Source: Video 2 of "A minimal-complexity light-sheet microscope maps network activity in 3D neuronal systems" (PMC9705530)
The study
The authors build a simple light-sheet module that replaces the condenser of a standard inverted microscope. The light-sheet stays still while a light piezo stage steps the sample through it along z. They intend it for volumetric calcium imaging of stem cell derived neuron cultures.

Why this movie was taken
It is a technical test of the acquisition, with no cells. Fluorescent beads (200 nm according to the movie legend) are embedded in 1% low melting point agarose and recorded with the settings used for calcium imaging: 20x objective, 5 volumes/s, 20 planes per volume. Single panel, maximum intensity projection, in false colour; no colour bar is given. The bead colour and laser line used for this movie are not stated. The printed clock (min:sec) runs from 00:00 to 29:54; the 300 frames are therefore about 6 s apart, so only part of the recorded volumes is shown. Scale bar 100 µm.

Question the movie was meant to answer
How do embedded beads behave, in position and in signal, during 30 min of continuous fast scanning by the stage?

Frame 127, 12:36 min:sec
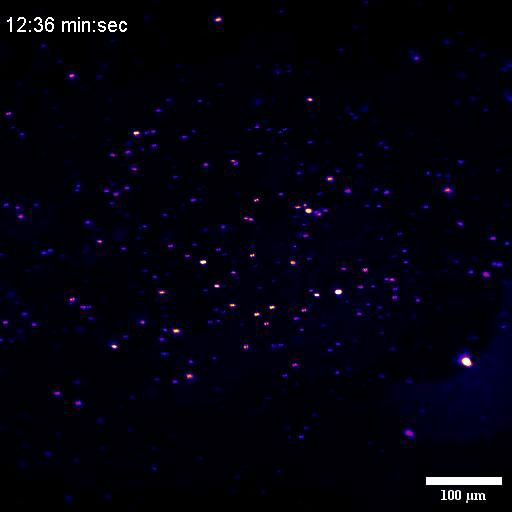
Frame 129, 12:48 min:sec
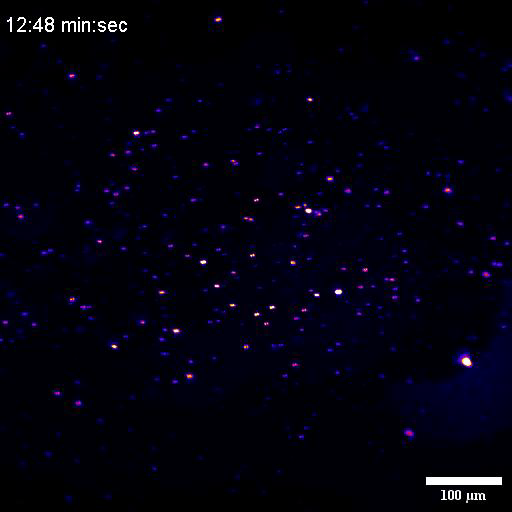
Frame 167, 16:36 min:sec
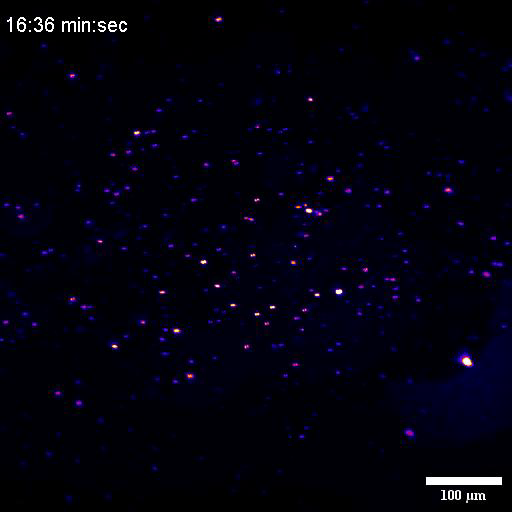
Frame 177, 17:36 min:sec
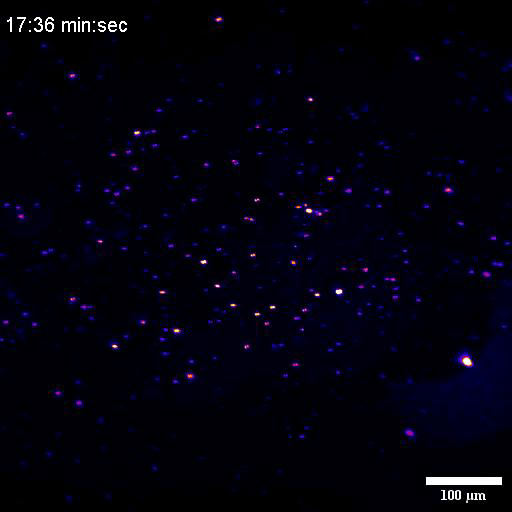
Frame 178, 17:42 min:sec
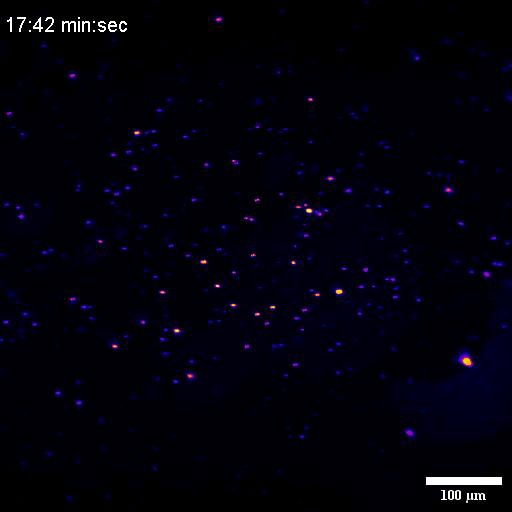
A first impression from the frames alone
The four dips may be one abrupt dark state of similar depth but different duration, blended into the frames. Seen: at 12:42 and 17:42 saturated objects leave saturation with rather flat tops and fall by about the same fraction as unsaturated beads. At 17:48 and 17:54 they separate strongly, and at 23:00 they are intermediate, with the aggregate's top still rather flat. Inference: if each frame averages the volumes of about 6 s after clipping, a mixture of normal and dark volumes gives this pattern. Assuming a common floor of about one fifth, the frame levels would correspond to dark periods of very roughly 2 to 3 s, 14 s, 8 s and 1 s. Depth would then be nearly constant and only duration would vary, as with a source switching between two states. The aggregate's nearly saturated core at 28:06 fits this less neatly.

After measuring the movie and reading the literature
Bead-test dimming: instrument dropouts of undecided depth
In a 30-minute test recording of fluorescent beads the whole picture dims four times with no bead moving, which points to an instrument fault; the movie hints that frames were blended in time, but only one saturated object can test whether all dips share one depth, and it leans against it.

The deciding test, the raw 5 Hz volumes, cannot be run here. This is a bead test without cells, so the question is what the instrument or the movie processing did. Four field-wide dips are plain at frames 127-128, 178-181, 231-232 and 282, against 0.18% frame noise. Beads do not move by more than 0.04 pixel. I take all four as instrument artefacts; the cause is untested.

I inverted the false colours, approximately the Fire table, and compared dip frames with their neighbours. The reader's pattern is there for one object. In 128 and 178 ordinary beads fall to 0.77 and the saturated aggregate to 0.80 and 0.76, with a flat top. In 179 and 180 beads fall to 0.20-0.22, the aggregate to 0.50-0.55. Frames 231-232 lie between. Eight other near-saturated objects fall like ordinary beads. In frame 127 beads lose 7% and the aggregate nothing.

One part of the inference has support. So bright an object should have stayed clipped at 0.77 illumination. It comes down instead, to yellow with almost no blue, as if clipped intensities were blended before colouring. The source text does not mention averaging.

The central part, one depth with different durations, is undecided. Unsaturated beads give only the product of depth and duration, so the test rests on a single aggregate of 137 objects. It leans against: with measured floors the aggregate should read 0.86 in 178 and 0.69 in 232, but reads 0.76 and 0.82. It is dimmer in 178 than in 232, while beads are much brighter in 178. Faint haze, about 0.80 in both frames, agrees, but covers only about three grey levels. Against this, a two-state fit with a free floor for each object leaves the aggregate unremarkable, rank 74 of 137 in residual; only 8 of 137 objects reverse order, most slightly; and the aggregate's hue shows a smaller reversal than its brightness. Compression error is thus not excluded. The quoted durations have no firm basis.

Clipping does not fully explain why the aggregate falls less, since its unsaturated edges do too. Slight blur was tested and is inconsistent: present in 179-180, absent as a width effect in 231-232 and 282.

The paper uses the movie for continuous streaming and small lateral movement; Figs 1, 2, 4 and 5 do not show it, and the supplement's figures could be read only as legends. Laser output changes are well known (PMC6438524). Video 1 shows no dip but lasts 200 s. The result is of low interest beyond a practical caution about reading brightness from such streams.

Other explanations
1. Several real depths, or a gradual course, with time averaging. For: aggregate errors of both signs, 127 with beads down and aggregate unchanged. Against: free-floor two-state fit is adequate for all objects within codec noise. About 45%.
2. One dark state, duration varies (reader's). See above. About 35%.
3. Single volumes simply dimmed, then clipped. For: 127, 179-181, 231, 232 and 282 have the clipped aggregate falling less. Against: 128 and 178 flat unclipped tops; aggregate edges, unsaturated, also fall less (0.37-0.51 in 179; 0.99-1.02 in 127). About 10%.
4. Loss of sharpness or plane slip in some frames. For: stacked beads wider in 179 than dim beads of like height (sx 1.95-2.01 vs 1.80-1.85; sy 1.62-1.70 vs 1.52-1.58); sharp beads fall more in 179 (0.173 vs 0.221, rho -0.37, p 1e-4). Against: no width dependence in 231, 232, 282 (p 0.17-0.62); compression of faint beads can broaden them. About 10%.
5. Darkness during part of one volume would hit only some depths: ratios are rather uniform (179: 10-90% 0.19-0.31). Unlikely.
6. Splice or sample motion: no shift, no exact repeats. Excluded.

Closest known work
PMC6438524 (IntensityCheck, opened by passages): laser output varies on short and long time scales, with small periodic 561 nm fluctuations presumably from room temperature, and long warm-up. Same: intermittent illumination change in fluorescence microscopy. Differs: small, sensor-measured, no ~80% dropouts, no light sheet. PMC5354410 (NicoLase) seen only as a search listing. Six searches gave no report of this artefact in this movie. What is left as new is only the description of this movie's dips, not a phenomenon.

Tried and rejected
My first draft held that a common depth was rejected at about 80%; the free-floor fit over 137 objects did not support that strength, and I lowered it. The draft's near-saturated pool was also compared with a floor of 0.34 that I had typed in, whereas the measured floor is 0.21; those predictions are withdrawn. Wrong aggregate coordinates in a check, corrected in a check. RGB-domain blending: rejected by missing blue. Pure scale-then-clip for 128/178: rejected. Saturation alone as reason for the aggregate's smaller fall: not enough, its unsaturated edges do likewise. Spatial gradient: none (|r| <= 0.09). General defocus: not adopted, inconsistent. The reader's durations of about 2, 14, 8 and 1 s follow from the bead losses (about 0.30, 1.8, 1.05, 0.12 frame losses) only if the common floor is assumed, which is undecided.

